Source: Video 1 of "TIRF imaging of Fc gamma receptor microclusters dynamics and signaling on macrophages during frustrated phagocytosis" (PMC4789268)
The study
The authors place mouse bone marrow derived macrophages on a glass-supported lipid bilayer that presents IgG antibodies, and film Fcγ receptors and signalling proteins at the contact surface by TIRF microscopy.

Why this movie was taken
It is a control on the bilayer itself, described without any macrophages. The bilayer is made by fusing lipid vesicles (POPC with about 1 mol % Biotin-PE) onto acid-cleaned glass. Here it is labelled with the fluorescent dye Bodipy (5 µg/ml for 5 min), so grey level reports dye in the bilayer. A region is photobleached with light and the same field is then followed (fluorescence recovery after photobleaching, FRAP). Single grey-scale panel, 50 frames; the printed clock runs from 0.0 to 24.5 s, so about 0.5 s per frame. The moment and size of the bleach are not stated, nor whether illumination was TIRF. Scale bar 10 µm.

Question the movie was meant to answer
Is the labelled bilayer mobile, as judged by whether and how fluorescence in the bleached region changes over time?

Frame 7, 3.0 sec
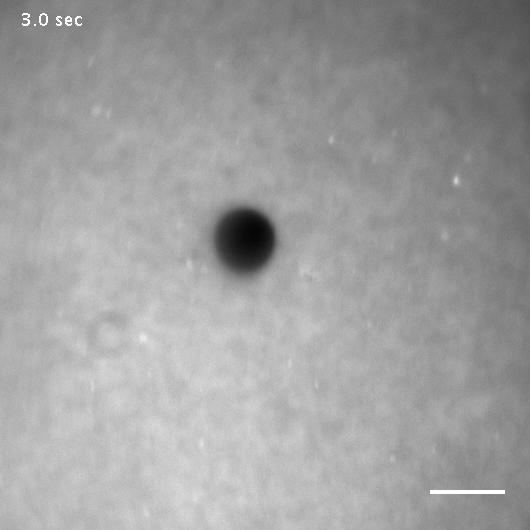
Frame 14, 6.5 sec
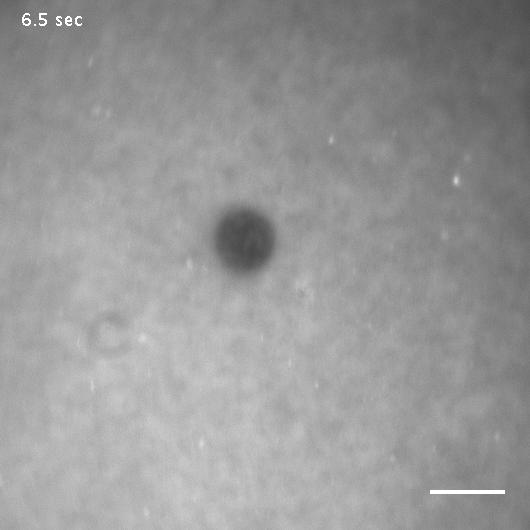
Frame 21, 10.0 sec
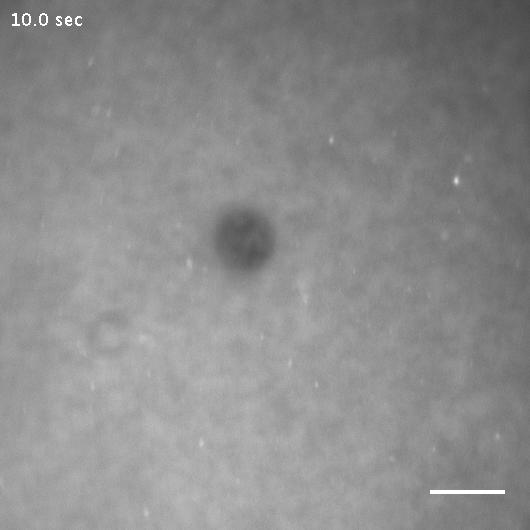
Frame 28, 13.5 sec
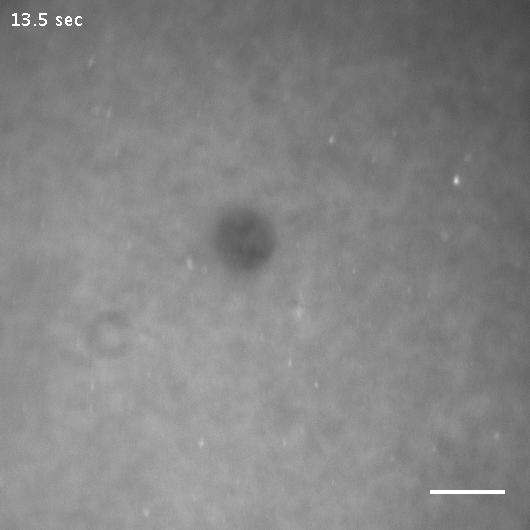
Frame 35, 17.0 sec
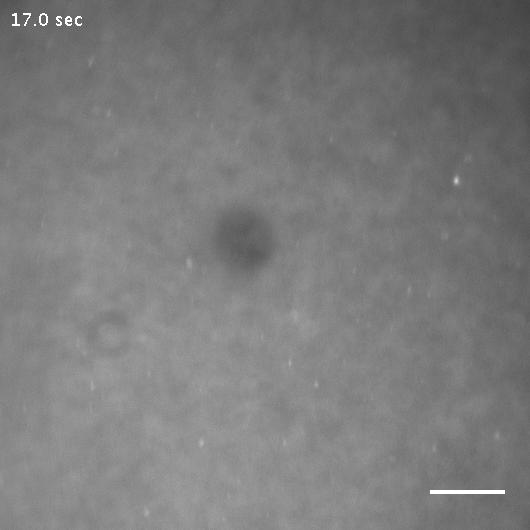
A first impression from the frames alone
Patch refills almost evenly while its outline persists and the neighbouring ring does not darken. The frames show the interior becoming nearly flat by about 4.0 s. The roughly 8.5 µm outline is still recognisable at 24.5 s, and no spreading shadow forms around it. A single irreversibly bleached population diffusing at normal lipid speed should fill from the rim and export bleached dye into the ring. The usual FRAP reading (recovery means lateral mobility) may therefore be wrong for much of this signal. I infer a renewable component (dye exchange through solution, or return from a dark state) beside a stuck one. A minor laterally mobile part remains possible. The background expects only a mobility test, so this bears directly on the control.

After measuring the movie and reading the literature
Bleached membrane patch refills in place, not sideways
In the one film meant to show that the artificial membrane is fluid, the single bleached spot brightens at nearly the same rate throughout, keeps its edge and does not dim its surroundings, so most of the recovery does not look like dye flowing in from the side and the film is weak evidence for a mobile membrane.

The movie is the control meant to show that the lipid bilayer carrying IgG is fluid. It holds one bleached spot, so everything here is 1 of 1. The tests that would name the cause (several spot sizes, washing out free dye, a covalently labelled lipid, a whole-field bleach) cannot be run on it.

In a fluid bilayer, unbleached dye enters from the rim and bleached dye leaves into the surroundings: the rim fills first, the edge blurs and a shadow spreads. None of these dominates here. After two blank frames the patch is nearly black. It then brightens at almost the same relative rate from the centre to 4.25 µm: 39-46% of the deficit remains in frame 20, 21-24% in frame 50. The edge stays near 4.3 µm and widens only from 0.70 to 0.83 µm. The ring just outside brightens; its integrated deficit halves. Simulated diffusion, analysed identically, shows clear broadening even at D=0.2 µm²/s. Changing display gamma or offset leaves the result, and the raw rise, 14 to about 97 grey levels, is not made by field fading.

Diffusion plus a stuck fraction fits poorly. Two-rate recovery in place fits well, and better with a small diffusing part, about 11% at D near 1 µm²/s. Evidence on that side includes the slowly shrinking tail at 6-10 µm. So the bilayer may be fluid, but most of what recovers does not report it.

The supply is inferred. Free Bodipy exchanging through solution suits the short stain with no stated dye wash, yet the field keeps fading and the exchange fit needs a renewing pool that does not bleach. A dark state also predicts return in place. One clue is odd: the mottle that returns is inverted, in this spot and in 0 of 60 control discs. Light unevenness shared by bleaching and imaging explains the first frames but, in its simple form, not the later ones; the inversion also relaxes late. I leave its cause open.

The clock needs care: frames come in near-identical pairs, so true intervals were probably uneven and rates are nominal.

The passages read and all four figures show no FRAP curve or profile; the text says only that mobility was confirmed. That recovery can occur without diffusion is established, most directly in PMC4936743 and, for photoswitching, PMC4169462. This is a new case of a known pitfall that weakens one control. It does not show that the IgG was immobile; the paper's moving IgG clusters are separate evidence that I did not re-measure.

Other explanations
1. Ordinary lateral diffusion plus an immobile fraction: against, edge, ring and radial timing. As main cause about 0.07 (a badly wrong clock raises it). For a minor part: the tail shrinks more slowly than the core (0.45 left at 6.25 µm versus 0.23 inside at f50), partly perhaps normalisation error.
2. Reversible dark state: for, predicts in-place return; against, simple proportional return should restore the mottle with the same sign, but it is inverted. Not excluded if return falls steeply with dose. With other photochemistry about 0.3.
3. Leaky barrier at the rim with a well-mixed interior: against, stationary mottle inside, unless that is a static brightness pattern. About 0.03.
4. Field fading or normalisation: against, raw centre rises about 83 grey levels. It does inflate late recovery.
5. Display gamma or offset: tested, shape result survives.
6. Drift or focus: drift below about 0.5 px; mottle outside stays positive.
7. Fast-returning solution glow: expected to finish within the bleach gap (inference), so cannot alone give the slow rise.

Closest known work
Nearest: PMC4936743 (opened). States that recovery can come from Brownian diffusion, convection or reversible photobleaching, that one recovery time cannot separate them, and that spot size must be varied; labelled lipids in supported DOPC bilayers gave D about 1.9 µm²/s. Same: the pitfall. Left as new: an actual bilayer control, Bodipy-stained, in which most recovery is in place.
PMC4169462 (opened): GFP photoswitching gives false fast recovery. Differs: fluorescent protein on histones.
PMC5521307 (opened): planar POPC bilayers, D about 2 µm²/s, about 80% mobile; the expected behaviour.
PMC6667493 (opened): BODIPY dimers; no such return in passages read.
PMC6365552 (opened): dye load alters lipid diffusion.
PMC4671060 (not opened, opening of abstract only): membrane domains rebind through solution.
Ten searches, hits in abstracts only, found no report of this effect for this dye or of an inverted mottle.

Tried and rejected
Median-ring normalisation was replaced by a fitted far field because control discs drifted by up to ±8%; fits on uncorrected profiles, including a 23% diffusing share, are superseded by a check. The first run of that fit gave no output. Darkening of lower sectors of the 7-12 µm ring in uncorrected data follows the field-wide tilt. Reservoir versus fading source is inconclusive. A single-pool shared-light account of the inverted mottle failed after f9.

